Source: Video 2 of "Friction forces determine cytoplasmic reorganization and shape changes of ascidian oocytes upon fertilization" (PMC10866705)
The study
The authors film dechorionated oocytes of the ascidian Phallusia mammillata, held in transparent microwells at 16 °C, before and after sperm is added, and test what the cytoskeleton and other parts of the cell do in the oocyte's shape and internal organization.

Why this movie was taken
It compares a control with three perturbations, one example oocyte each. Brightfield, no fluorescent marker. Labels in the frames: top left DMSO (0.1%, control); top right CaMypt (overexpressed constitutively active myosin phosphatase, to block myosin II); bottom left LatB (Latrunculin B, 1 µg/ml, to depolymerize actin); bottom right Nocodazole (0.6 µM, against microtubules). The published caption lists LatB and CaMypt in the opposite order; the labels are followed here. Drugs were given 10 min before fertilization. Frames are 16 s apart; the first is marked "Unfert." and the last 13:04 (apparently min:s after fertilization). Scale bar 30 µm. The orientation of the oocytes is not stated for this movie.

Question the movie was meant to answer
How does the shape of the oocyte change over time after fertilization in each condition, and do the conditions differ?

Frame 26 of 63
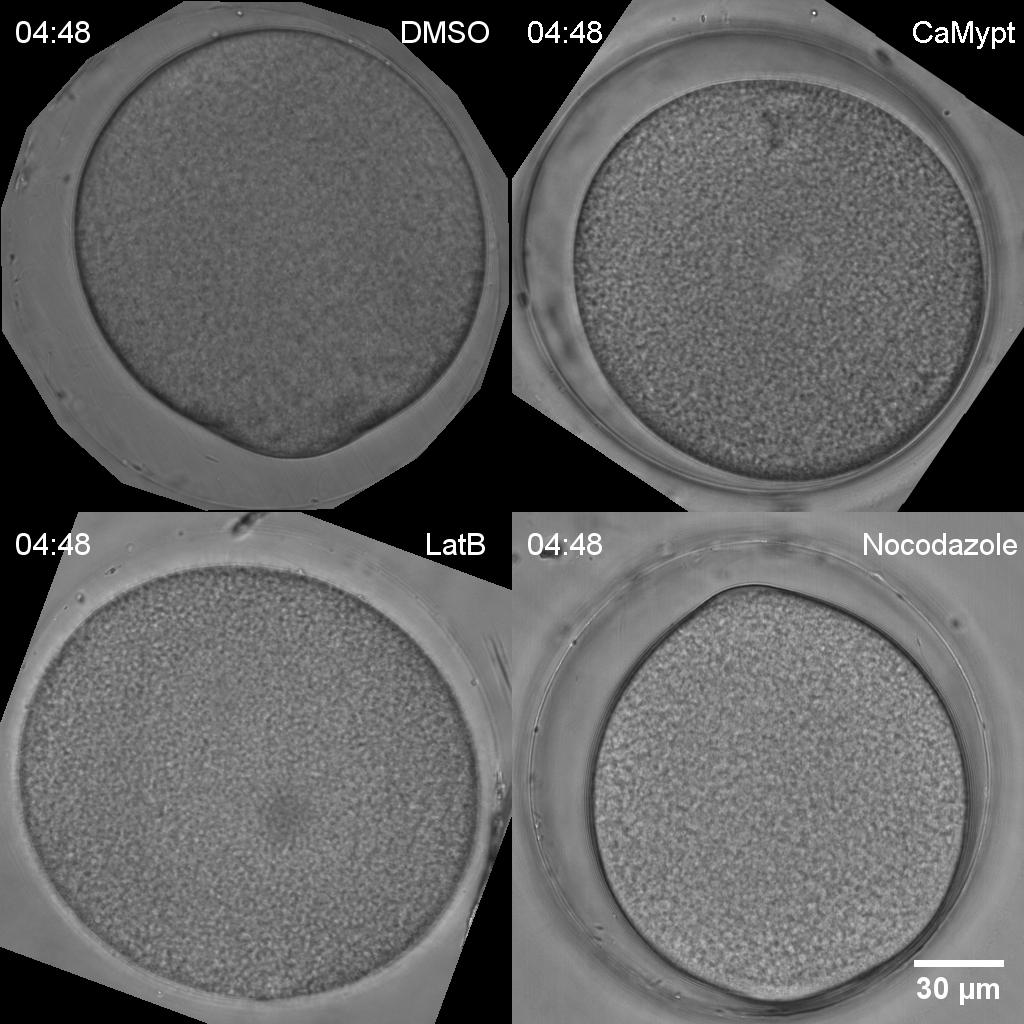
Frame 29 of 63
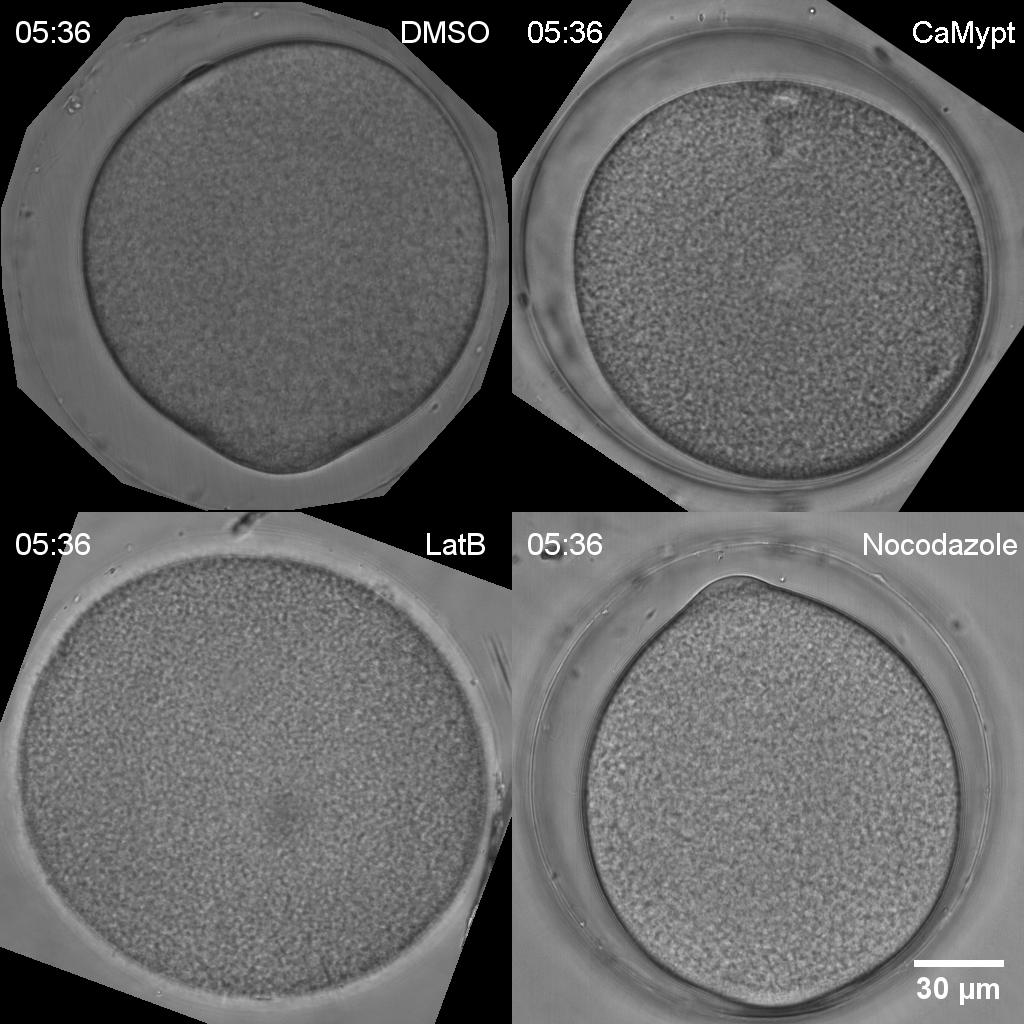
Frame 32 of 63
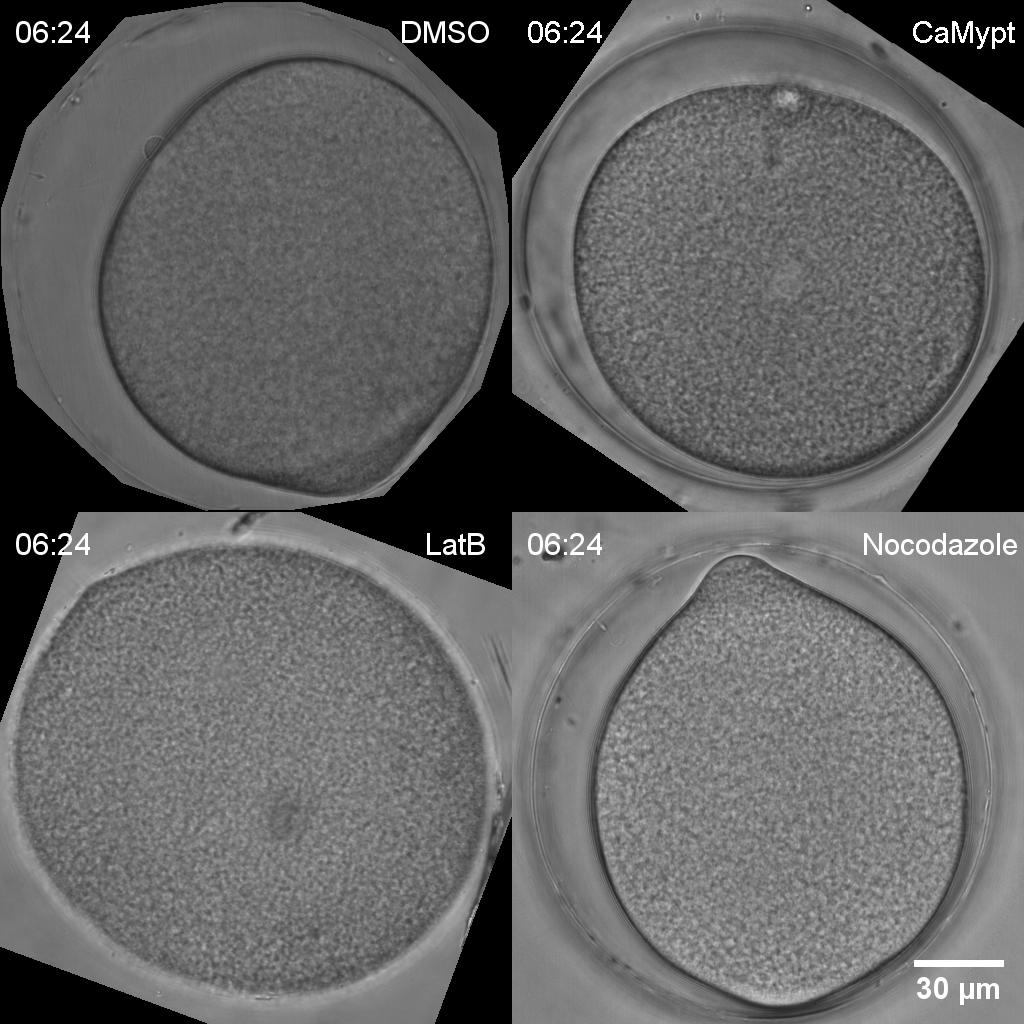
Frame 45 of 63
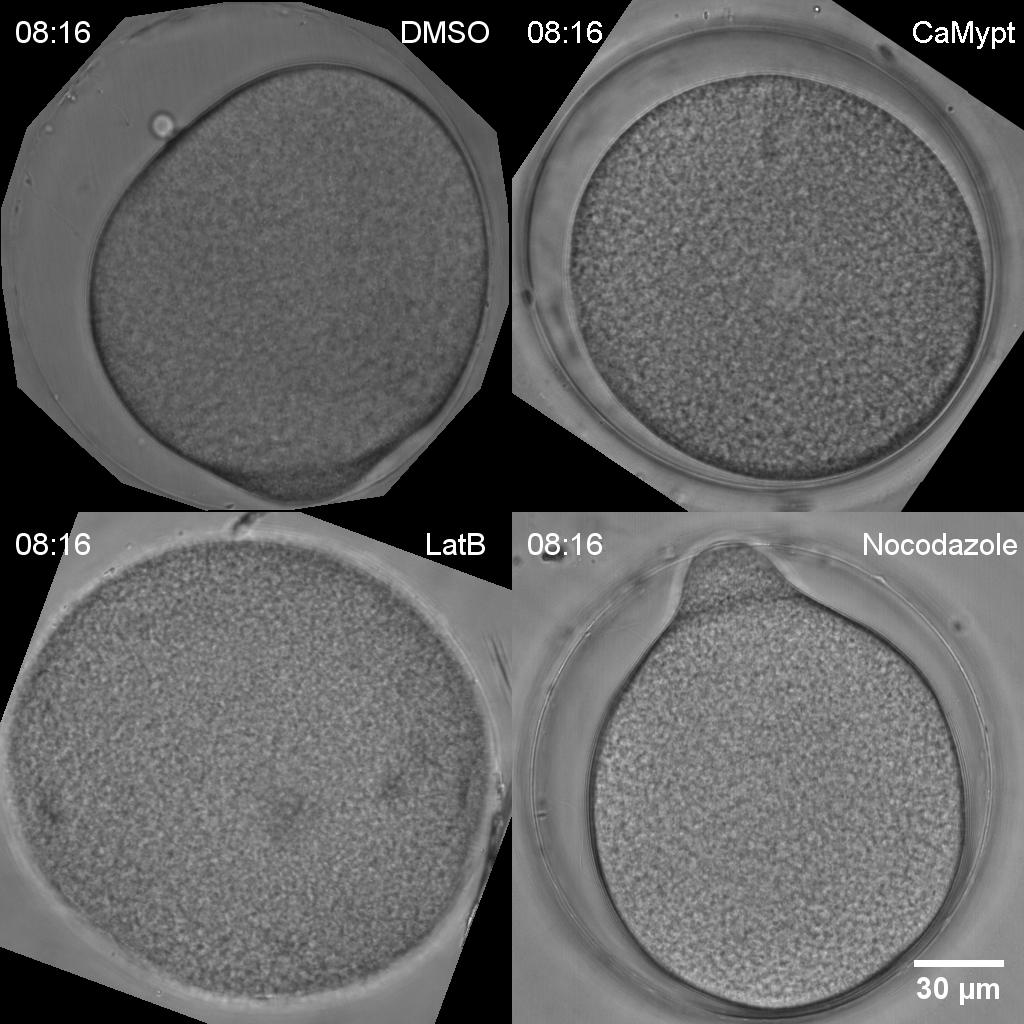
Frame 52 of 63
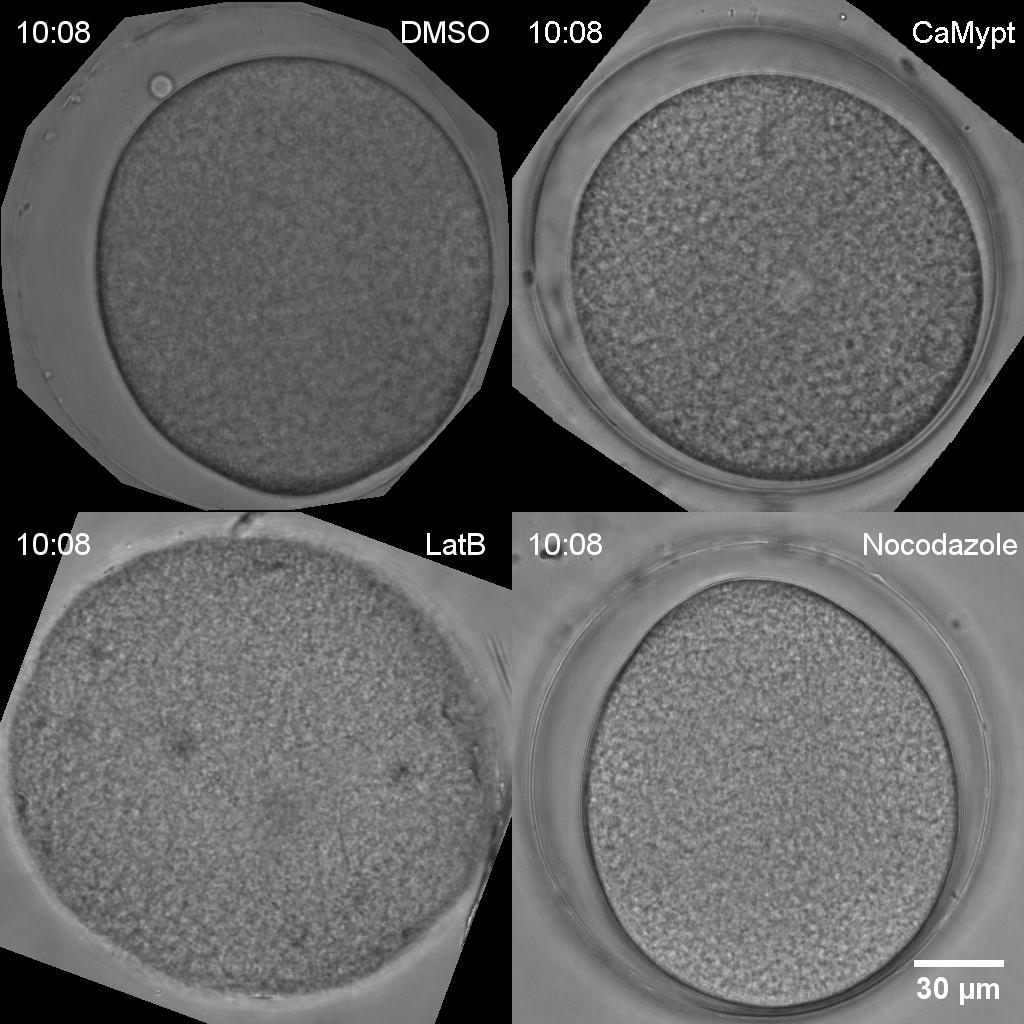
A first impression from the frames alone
A curved boundary separates finer, yolk-poor contents of the protrusion from the yolky cytoplasm. From about 06:56 to 09:04 the protrusion's interior looks finer grained than the cell body, and a dark arc marks its base. The arc disappears as the protrusion collapses. Inference: a cortical actin cap could exclude yolk, yolk-free cytoplasm around the chromosomes could fill the space, or the arc could be an abortive constriction. The arc might also be an out-of-focus shoulder fold. How the cell sorts its contents without microtubules is unexplained.

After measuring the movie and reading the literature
Dark line in egg bulge: sorting not shown
In the one sea-squirt egg filmed without microtubules, a bulge looks dimmer than the cell body and has a dark line at its base, but its grain is not clearly finer and the line lies where the body's own edge would continue, so sorting of the contents is not shown.

The test that would settle this, optical sections with markers, cannot be made from a single-plane movie, and no other opened movie contains nocodazole. Everything below concerns 1 egg.

After fertilization, the vegetal end of an ascidian egg forms a contraction pole and the animal end buds off a small polar body. In the nocodazole egg a broad bulge rises at the animal end instead, grows a notched neck and sinks back by frame 49. The first reader saw finer, yolk-poor contents behind a dark arc.

Two parts hold. The bulge is dimmer than the body in 6 of 6 measured frames, and the arc is darker than any parallel line in the body in 6 of 6. Finer grain does not hold: the bulge is within the range of nearby body in 5 of 6 frames and just above it in one. Against deep body it is 1-5% finer in 5 of 6. The method excludes a 20% change in 3 of 3 frames, but a 10% change in only 1 of 3. Strong yolk exclusion is thus unlikely; a mild difference is not excluded.

Where is the arc? A curve through the body's edge on the two shoulders lands within 7 px (about 2.4 um) of it in 6 of 6 frames; without a bulge it finds the real edge within 6 px in 9 of 9. The edge visibly turns inward at the right notch. In untreated Video 1, the edge runs across the base of the contraction pole in 2 of 8 frames viewed, but is diffuse later and was not confirmed numerically. I therefore favour a shoulder seen in projection, about 60%.

Several results go against it. A sheet across the neck would join the same notches. The dimness lacks an explanation: the same egg's contraction pole and CaMypt blebs are bright. A dim band lingers under the animal edge through about frame 52, and a finer layer existed there before the bulge. A ring at the neck, as in mouse eggs in low nocodazole, also remains possible.

The bulge itself has a relative: chromosome-induced cortical protrusion surviving nocodazole in mouse eggs. The source pictures it in Extended Data Fig. 1 without discussion; the fixed nocodazole egg in Extended Data Fig. 2 lacks it, so it is seen in 1 of 2 pictured eggs.

Seen: a bulge, its dimness and a dark line. Untested: the cause. Sorting of contents is not shown.

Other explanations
1. Different cytoplasm in the bulge (about 18%). For: dimmer in 6 of 6 frames, sharp base line in 4, lingering dim band after collapse, finer sub-edge layer before the bulge. Against: no grain change of 20% or more (3 of 3 frames). A 10% change, or a change that leaves grain the same (mitochondria or ER among the granules), is not excluded. Strong yolk exclusion is unlikely.
2. Abortive constriction or ring at the neck (about 14%). For: notches; mouse eggs in low nocodazole form an Anillin ring at the neck of such a protrusion. Against: by eye only, the neck widens in frames 46-48; neck width was not measured, and there is no marker. Cortical tension at the neck would also create the shoulder, so this can coexist with the preferred reading.
3. Actin cap excluding yolk (about 4%). For: caps above meiotic chromosomes are known. Against: the arc lies about 19 um below the tip, and the one fixed nocodazole egg shown at 6 mpf has actin mainly at the contraction pole; that egg has no bulge, so it is weak evidence.
4. The upper bulge is the contraction pole (about 2%). For: timing and look like Video 1. Against: bright crescent and pointed bulge at the bottom, labelled CP by the authors.
Remaining about 2%: other.

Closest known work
Nearest: PMC3179692 (opened by keyword), mouse eggs: cortical protrusion above chromosomes persists after nocodazole. Same: protrusion without a spindle. Differs: species; no yolk or interior interface in the passages read.
PMC7162913 (opened by keyword), mouse, low nocodazole: protrusion around unsegregated chromosomes with an Anillin ring at its neck. Differs: a small spindle remains and the protrusion pinches off.
PMC7760350 (opened by keyword), Phallusia polar-body outpockets above chromatin with actin cap. Same species and site; no nocodazole passage returned.
PMC10569601 (opened by keyword), C. elegans: nocodazole increases membrane ingression in meiosis I; different geometry.
PMC9993042 (opened by keyword), Plk1 and Cdc42 actin polymerization; no passage on such a bulge.
PMC10866705, source: bulge pictured, not discussed.
PMC3690527: seen in search only.
Left as new: only a dim interior and a dark base line in 1 egg, without an established cause; no paper found describing it.

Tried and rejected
Circle fit to the outline as arc predictor: rejected, the cell is pear-shaped. The narrow (+/-10 px) arc search of a check limits its own answer, so the wide search of a check is used for position. First sub-edge mask after collapse was too deep, replaced by a band following the edge. Rim bands gave scattered half-widths (1.65-2.28) and were not relied on. Nocodazole CP mask partly over the edge. Quadratic edge fit in Video 1 was contaminated by the bulge outline: no numerical confirmation there. Not run: neck width over time, model of light path through the bulge.

